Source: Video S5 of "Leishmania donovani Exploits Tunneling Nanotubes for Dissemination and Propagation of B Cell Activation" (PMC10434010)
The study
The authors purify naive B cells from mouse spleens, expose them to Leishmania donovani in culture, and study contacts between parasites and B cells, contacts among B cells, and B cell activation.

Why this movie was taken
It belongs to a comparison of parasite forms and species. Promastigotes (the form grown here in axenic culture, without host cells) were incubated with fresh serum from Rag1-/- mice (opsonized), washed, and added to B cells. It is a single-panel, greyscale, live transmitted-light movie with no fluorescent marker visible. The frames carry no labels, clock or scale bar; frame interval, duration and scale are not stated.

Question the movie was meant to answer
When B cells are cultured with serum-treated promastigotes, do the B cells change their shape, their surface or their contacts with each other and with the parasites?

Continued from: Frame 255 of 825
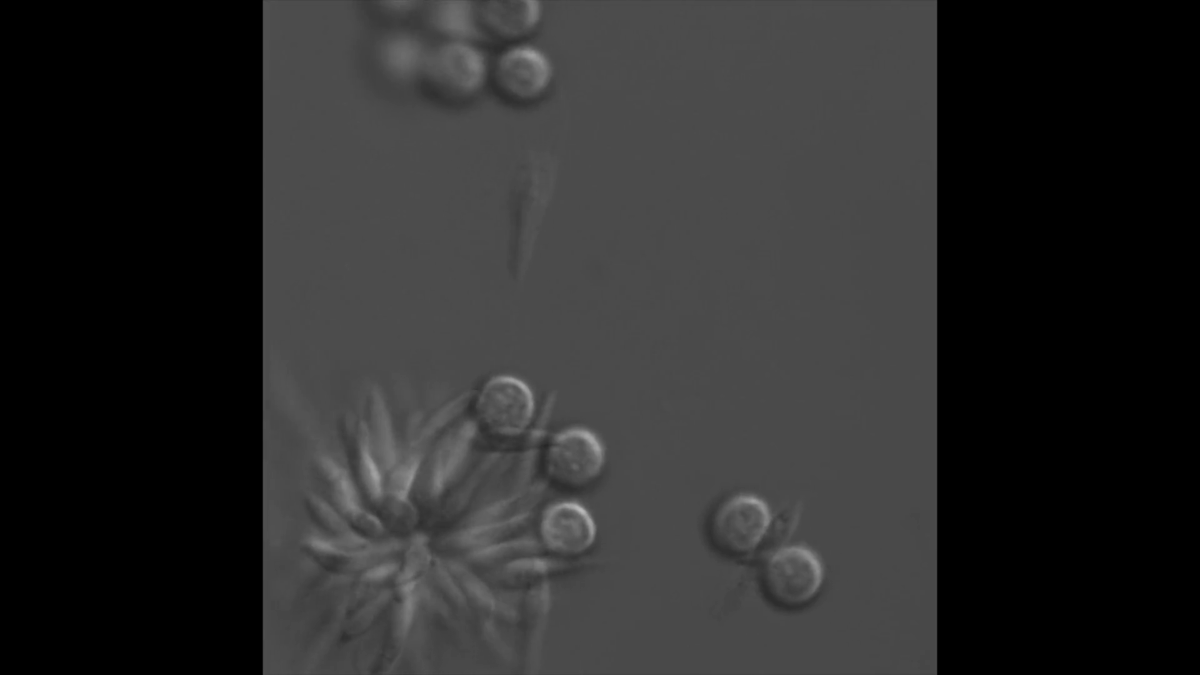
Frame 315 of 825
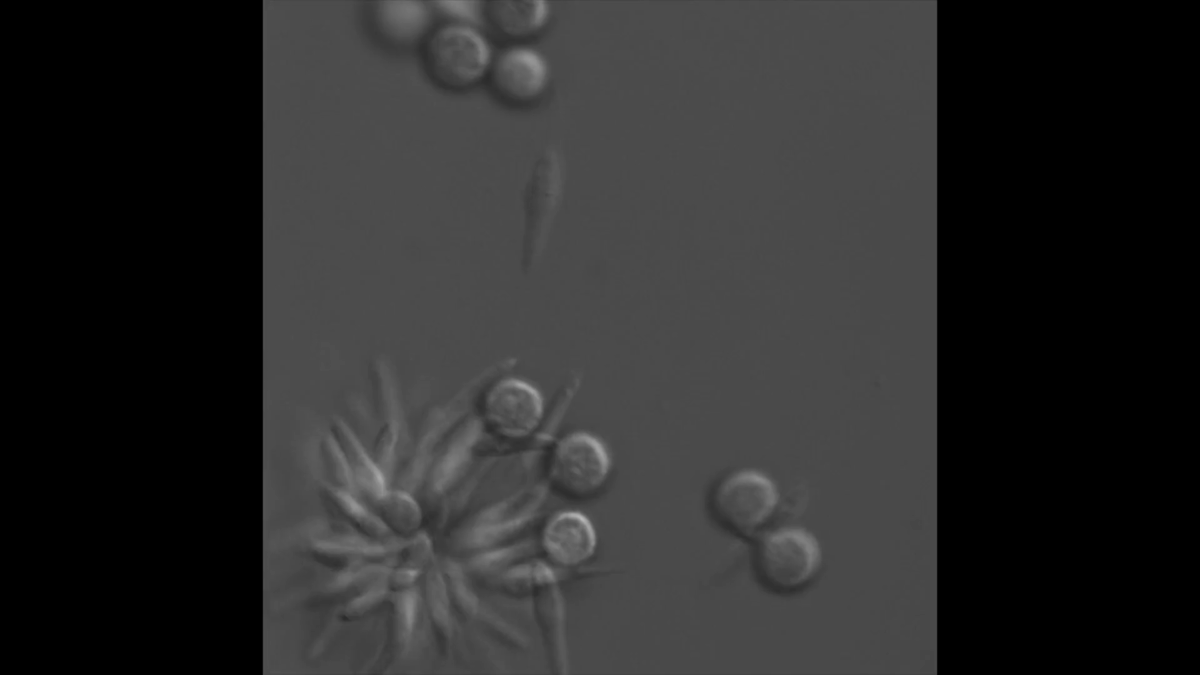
The promastigote near the B cell cluster behaves as if leashed by its flagellum. It advances toward the cluster by about a third of its body length, then drops back while the lowest B cell hardly moves. A fine filament briefly reappears between them during the advance, which strengthens the tether idea again, though its attachment point stays unresolved. The cluster itself tips clockwise without its focused cells separating.

At the rosette, the gap between the upper and middle B cells holds, with the promastigote's tip still at the middle cell's edge, so the bridge seems to have stabilised after its stretch. The long promastigote now arches over the upper cell with its tip projecting beyond it, so any attachment is probably along its side, not at its end as I suggested.

The separate pair swings about 20 degrees clockwise, rebounds partway and then holds its angle, spacing unchanged, as an adherent but passively moved unit would. The focused B cells remain round without clear ruffling.

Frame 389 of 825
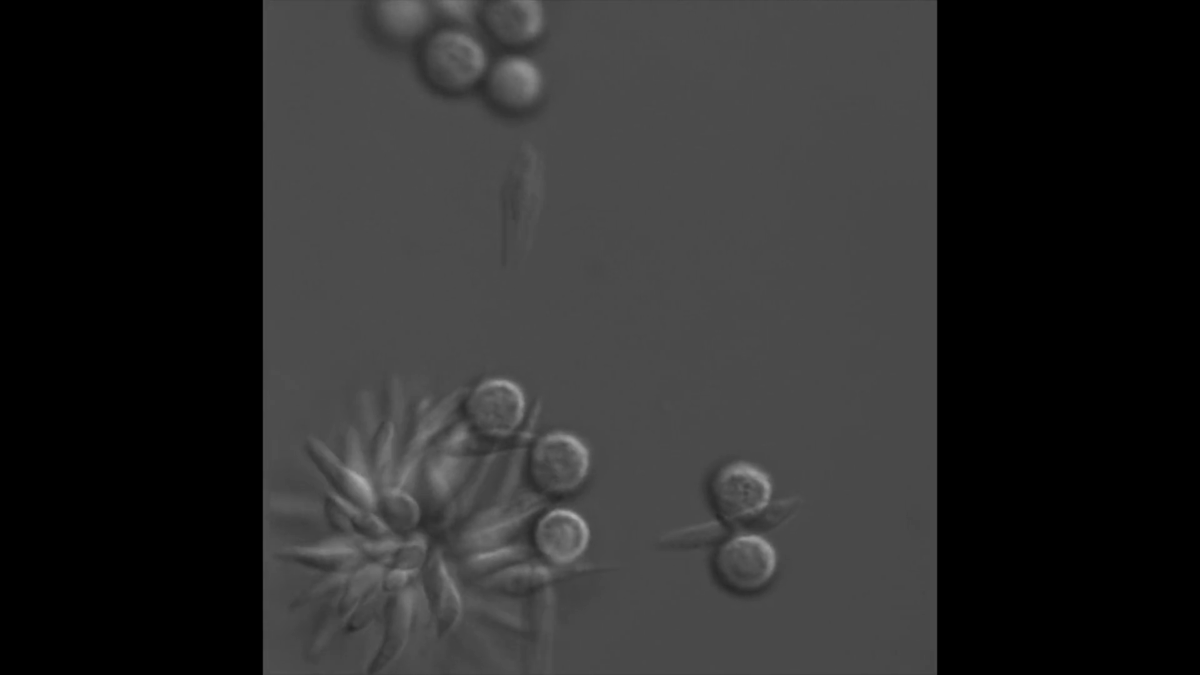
The rosette bridge now carries two B cells as a unit, which supports adhesion at both ends. The upper and middle cells shift about a third of a cell diameter toward the rosette with their spacing unchanged, while the lowest cell moves much less. Midway, the middle cell swings out of focus and returns, yet the promastigote's tip stays at its edge, so this contact tolerates tilting. The long promastigote arching over the upper cell no longer projects beyond it by the end, so lasting attachment along its side now looks doubtful.

The separate pair turns about 30 degrees clockwise in the first half, then holds. Parasite material comes into focus across the B cell junction, with narrow ends on opposite sides at slightly different angles. Two promastigotes fit, but one bent parasite remains possible.

The parasite below the cluster swings beneath its lowest B cell at nearly constant distance, consistent with a leash, though no flagellum resolves. The B cells stay round without clear ruffling, so binding still outpaces any visible shape response.

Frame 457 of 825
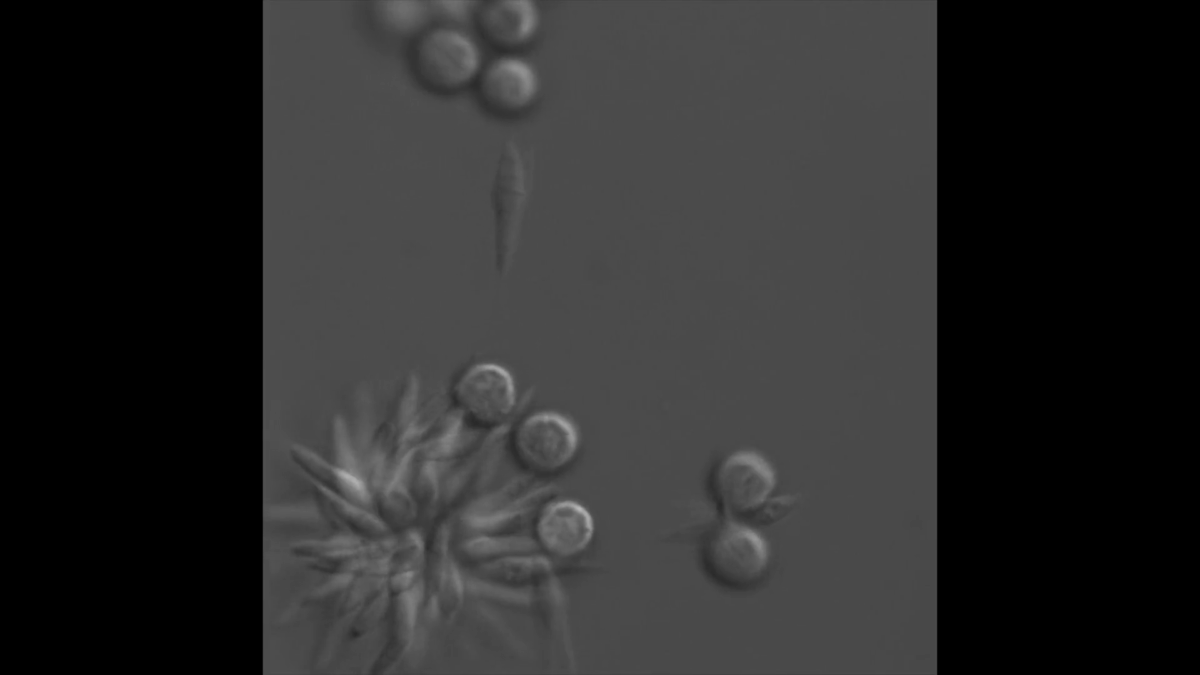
The upper and middle rosette B cells travel together again, away from the lowest one, which hardly moves, so its gap to the middle cell reopens by about a quarter of a cell diameter. The gap opens stepwise from midway, overshoots when the middle cell swings partly out of focus around frame 439, and then settles back a little. The bridging promastigote's tip stays at the middle cell's edge through most of this, until about frame 447. By frame 451 the tip is no longer seen there and the parasite's outline under the upper cell is lost as the parasites re-angle. The two cells end slightly closer rather than drifting apart, so the bridge may persist out of focus, but release at the middle cell is at least as likely.

The separate pair shifts and turns about 10 degrees clockwise near the end, with its spacing kept. A fine strand now spans one side of the junction; a parasite edge or flagellum, or a thin B cell process, could produce it.

The leashed parasite follows the cluster's small drift. A faint line trails from its rosette-facing end, so which end bears the flagellum is again uncertain. The B cells remain round, without clear ruffling.

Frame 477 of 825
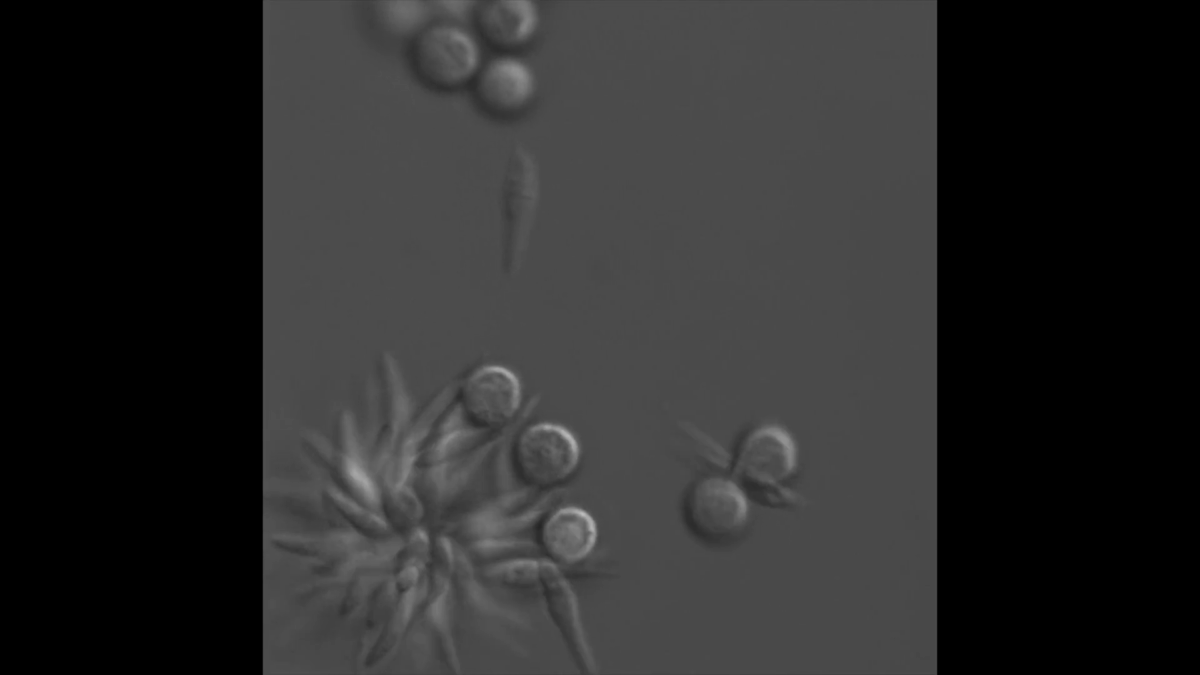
The bridged pair keeps turning as one body, almost 40 degrees clockwise and fairly steadily, and drifts by more than half a cell diameter with its B cell spacing unchanged. The parasite parts projecting from either side swing the same way. They briefly line up across the junction and then bend apart, so one flexible promastigote fits as well as two. The fine strand noted earlier stays between the B cells throughout and, at mid-turn, crosses the projecting parasite at a steep angle. It is therefore less likely to be that parasite's edge; a flagellum or a thin B cell process remains possible.

At the rosette, the upper B cell gains a short, fine filament on its outward side from about frame 465, roughly a third of a cell diameter long. It could be a B cell process, a flagellum, or the narrow end of a rosette parasite lying beneath the cell.

The promastigote under the upper cell is visible again at that cell's margin, which argues against its release there. The middle cell moves slightly back toward the lowest one, and its contact with the bridge is unresolved. Rosette parasites fan out and re-angle, with one swinging into focus below the lowest cell. The cluster barely moves, and no B cell clearly spreads or ruffles.

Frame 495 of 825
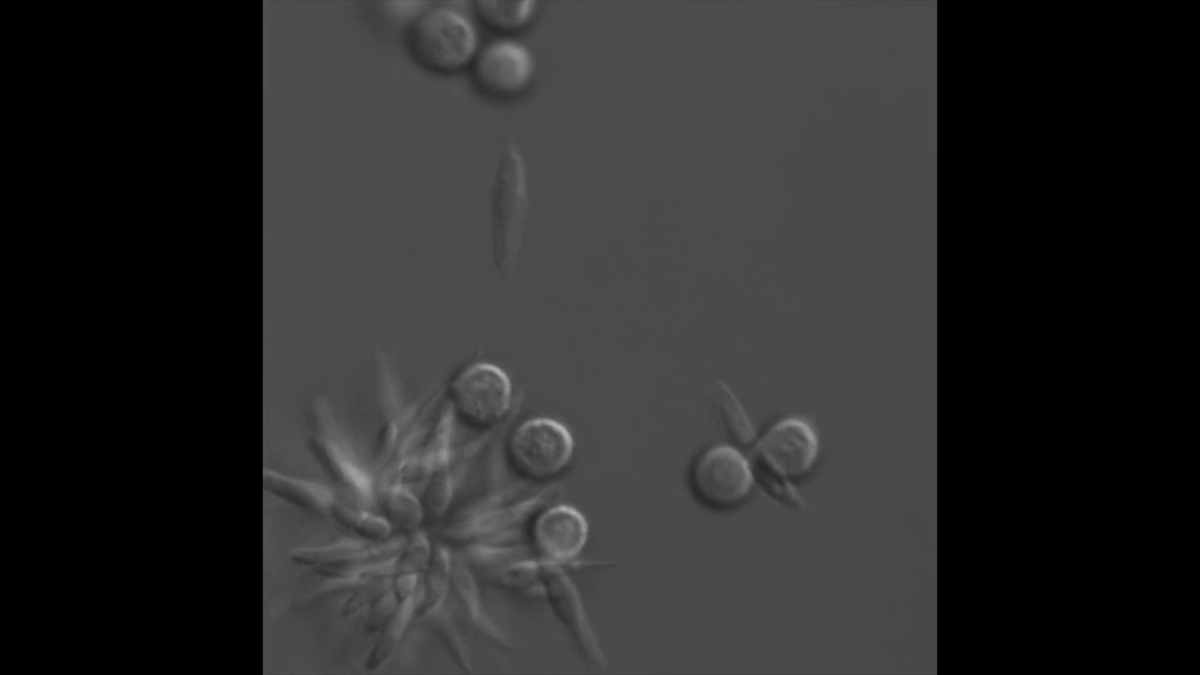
The separate B cell pair turns another 20 degrees or so clockwise, again steadily, and keeps its spacing. The parasite parts on either side rotate by a similar amount. They now nearly line up through the junction, with a combined length close to that of the promastigote below the cluster, so one flexible parasite gripped by both B cells is somewhat more likely than two. The fine strand survives as a short bar at the junction, and the B cell nearest it looks slightly drawn out toward it; parasite overlap could produce the same outline.

The cluster moves away by about a third of a cell diameter while its presumed leashed parasite hardly follows, so any tether must be slack or extending. The upper rosette B cell keeps its fine outer filament, which points toward that parasite. It could be the parasite's flagellum, which would reverse the tether, or a thin B cell process, or the tip of another parasite.

The three rosette B cells shift slightly together, and a parasite tip stays between the upper two. The upper cell's edge looks pointed where parasites meet it, but overlap could explain this; there is no clear ruffling.

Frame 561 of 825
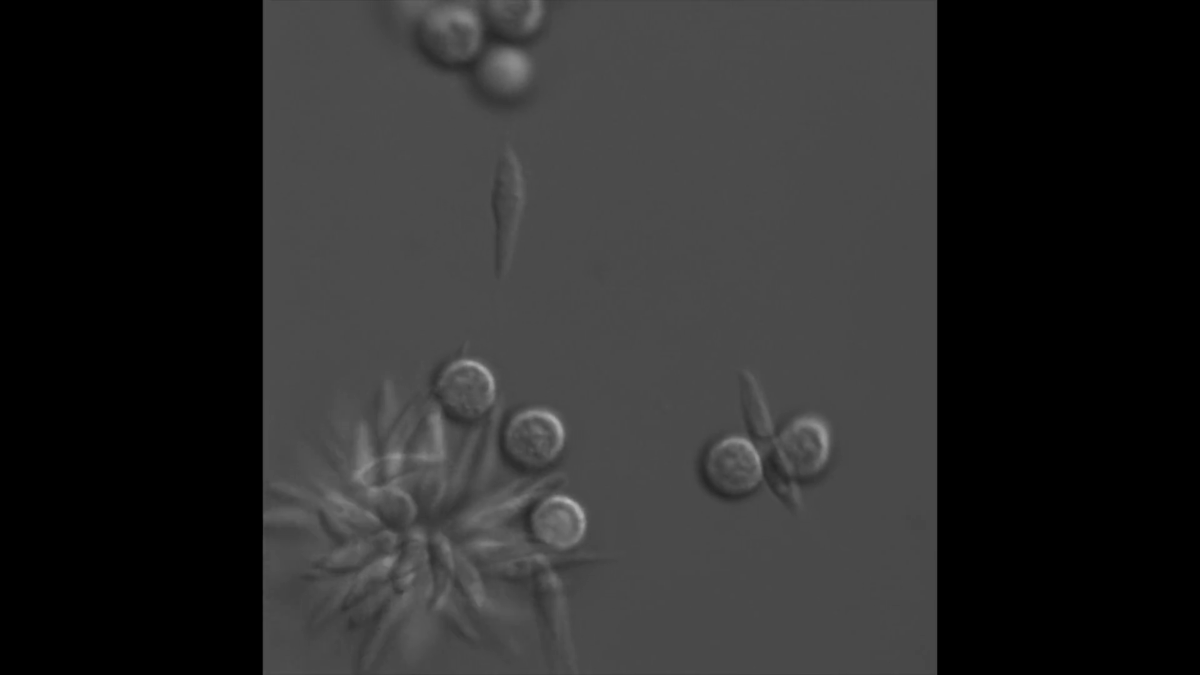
The separate B cell pair now looks most like two cells gripping one flexible promastigote. The pair turns slightly clockwise early on, then largely holds its angle and spacing while the parasite's two halves straighten into better alignment. A fine edge crosses the junction between them, although overlap still prevents tracing one body with certainty.

The upper rosette B cell swings sideways around the rosette's edge by about a third of a cell diameter, without moving farther from its centre, and a parasite tip stays at its pointed margin, supporting attachment there. The middle cell follows only partly, so their gap widens slightly and any bridge between them must be giving a little. The upper cell's fine filament persists, looks slightly longer and travels with it, while the parasite below the cluster barely moves. This favours a strand anchored to the B cell, either a thin process or an attached flagellum, or a rosette parasite's tip carried beneath the cell.

Below the lowest B cell, a parasite swings about its near end. A narrow gap opens between them, so that end is probably held by neighbouring parasites instead. The B cells remain round without clear ruffling.

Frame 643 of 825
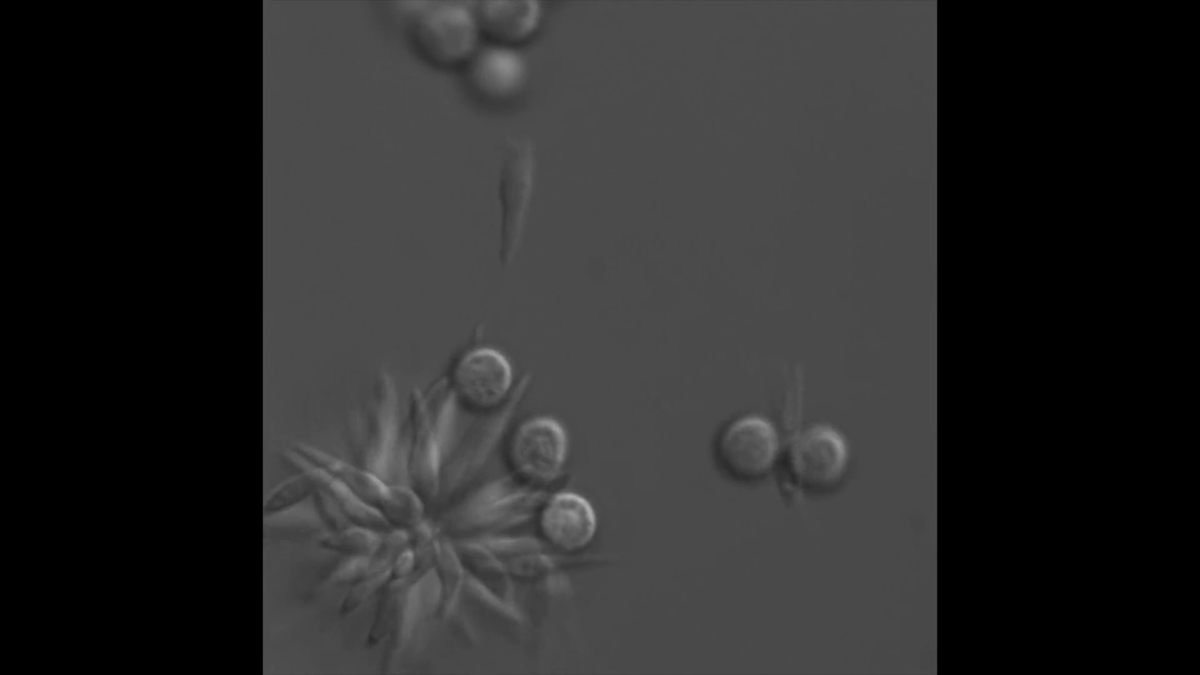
The rosette's middle B cell seems to be gaining a contact on its other side. It sinks back toward the lowest B cell, and by the end a dark promastigote tip from the rosette lies under its lower margin, in the narrowed gap between the two. This could become another parasite bridge, but the overlap is recent and the depths differ. The cell looks slightly oval there; tilt or the underlying parasite could explain that as well as a real shape change.

The upper B cell shifts by about a third of its diameter, partly outward and partly sideways, and its gap to the middle cell widens slightly. The long promastigote between them now ends clear of both, so a lasting bridge there looks doubtful. A thin curved strand and a blurred parasite still reach the upper cell's rosette-facing side, suggesting it remains tethered there. Its outer filament lengthens to nearly half a cell diameter, either because a B cell process is growing or because a flagellum or parasite tip is sliding out from beneath the cell.

The separate pair holds still for most of the interval, then turns about 25 degrees clockwise with its parasite, spacing unchanged. The cluster gains no cells, and no B cell clearly ruffles.

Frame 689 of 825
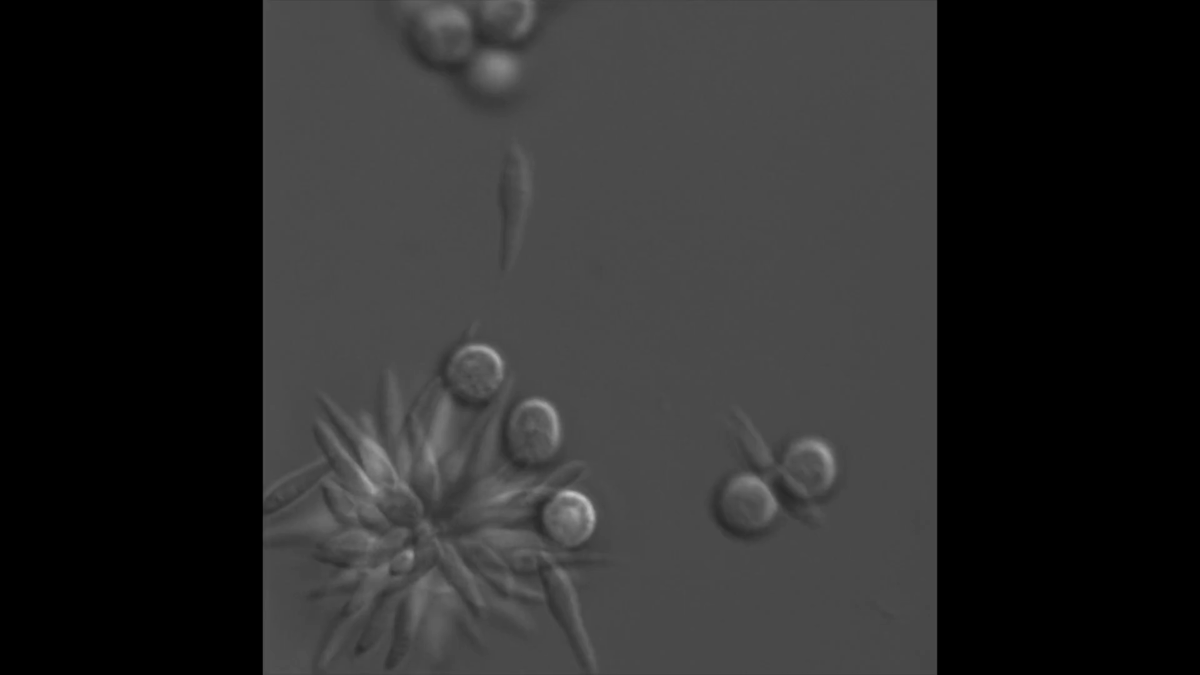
The rosette's middle B cell loses the contact it seemed to be gaining, and it may be the first here to change shape. Late in the interval it moves away from the lowest B cell, and the promastigote tip that lay under its margin is left in the open gap. My suggestion of a developing bridge there now looks wrong. The cell still looks oval, about a quarter longer than wide, and sharper once clear of that tip, so this parasite's overlap does not explain it. Mild elongation is possible, but tilt or hidden contact beneath remains plausible, and no ruffle or leading edge appears.

The separate pair reverses its long clockwise trend. It rocks back and forth, ending about 40 degrees counterclockwise with its parasite tilted alongside and cell spacing kept, so beating or flow probably drives adherent cells.

The upper B cell keeps its outer filament and rosette-facing strand. Below the lowest cell, a promastigote comes into focus and swings about its near end while that B cell hardly moves.

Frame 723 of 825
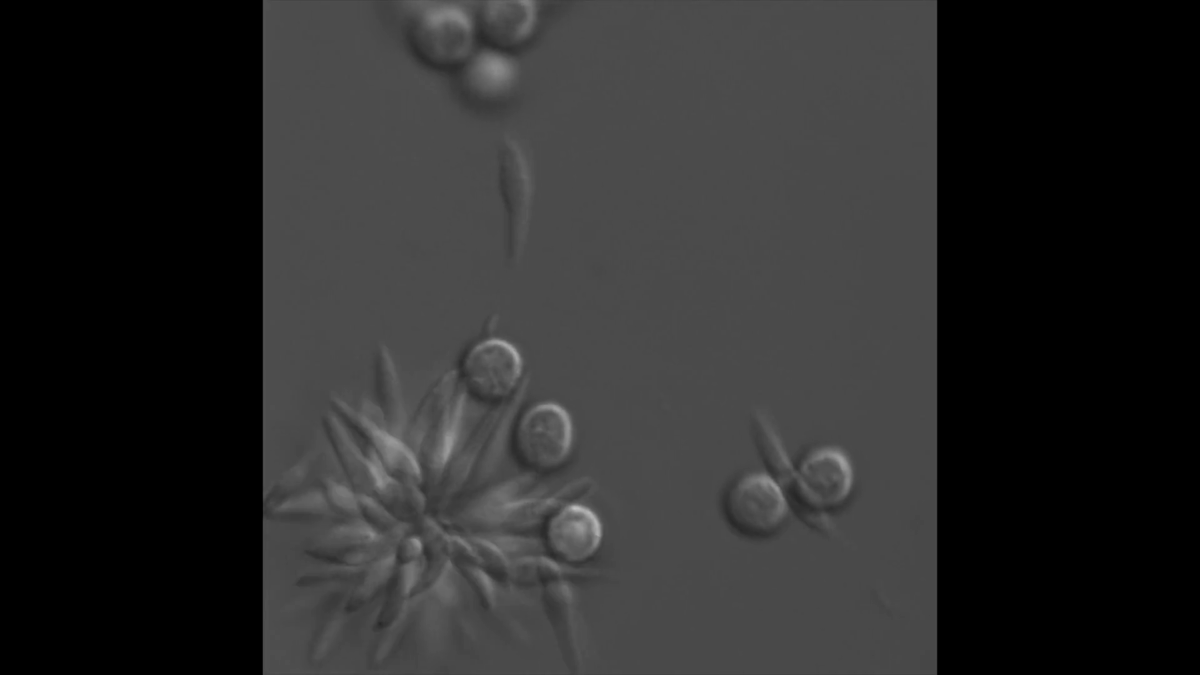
The rosette and its three B cells turn slowly in the same direction, which supports all three being linked to it, though loosely. They rotate clockwise by roughly 5 degrees, mostly in the first half with a small step at the end, and parasites on the far side turn by a few degrees the same way. The upper and middle cells keep their spacing, but the lowest drifts farther from both, by about a fifth of a cell diameter, so the clump is not rigid. Tethered flagellar beating could supply the force, but fluid flow could turn the whole clump too. Parasite ends stay beside the upper B cell's rosette-facing side, and its outer filament again travels with it.

The middle B cell stays oval throughout, with nearly the same proportions while its position shifts and neighbouring parasites re-angle. Mild real elongation is therefore somewhat more likely, though it may have a fixed tilt, and it shows no leading edge.

The separate pair turns about 10 degrees clockwise, mostly early, spacing kept. A fine extension, possibly a flagellum, continues from its parasite's lower end. The cluster gains no cells, and no B cell clearly ruffles.

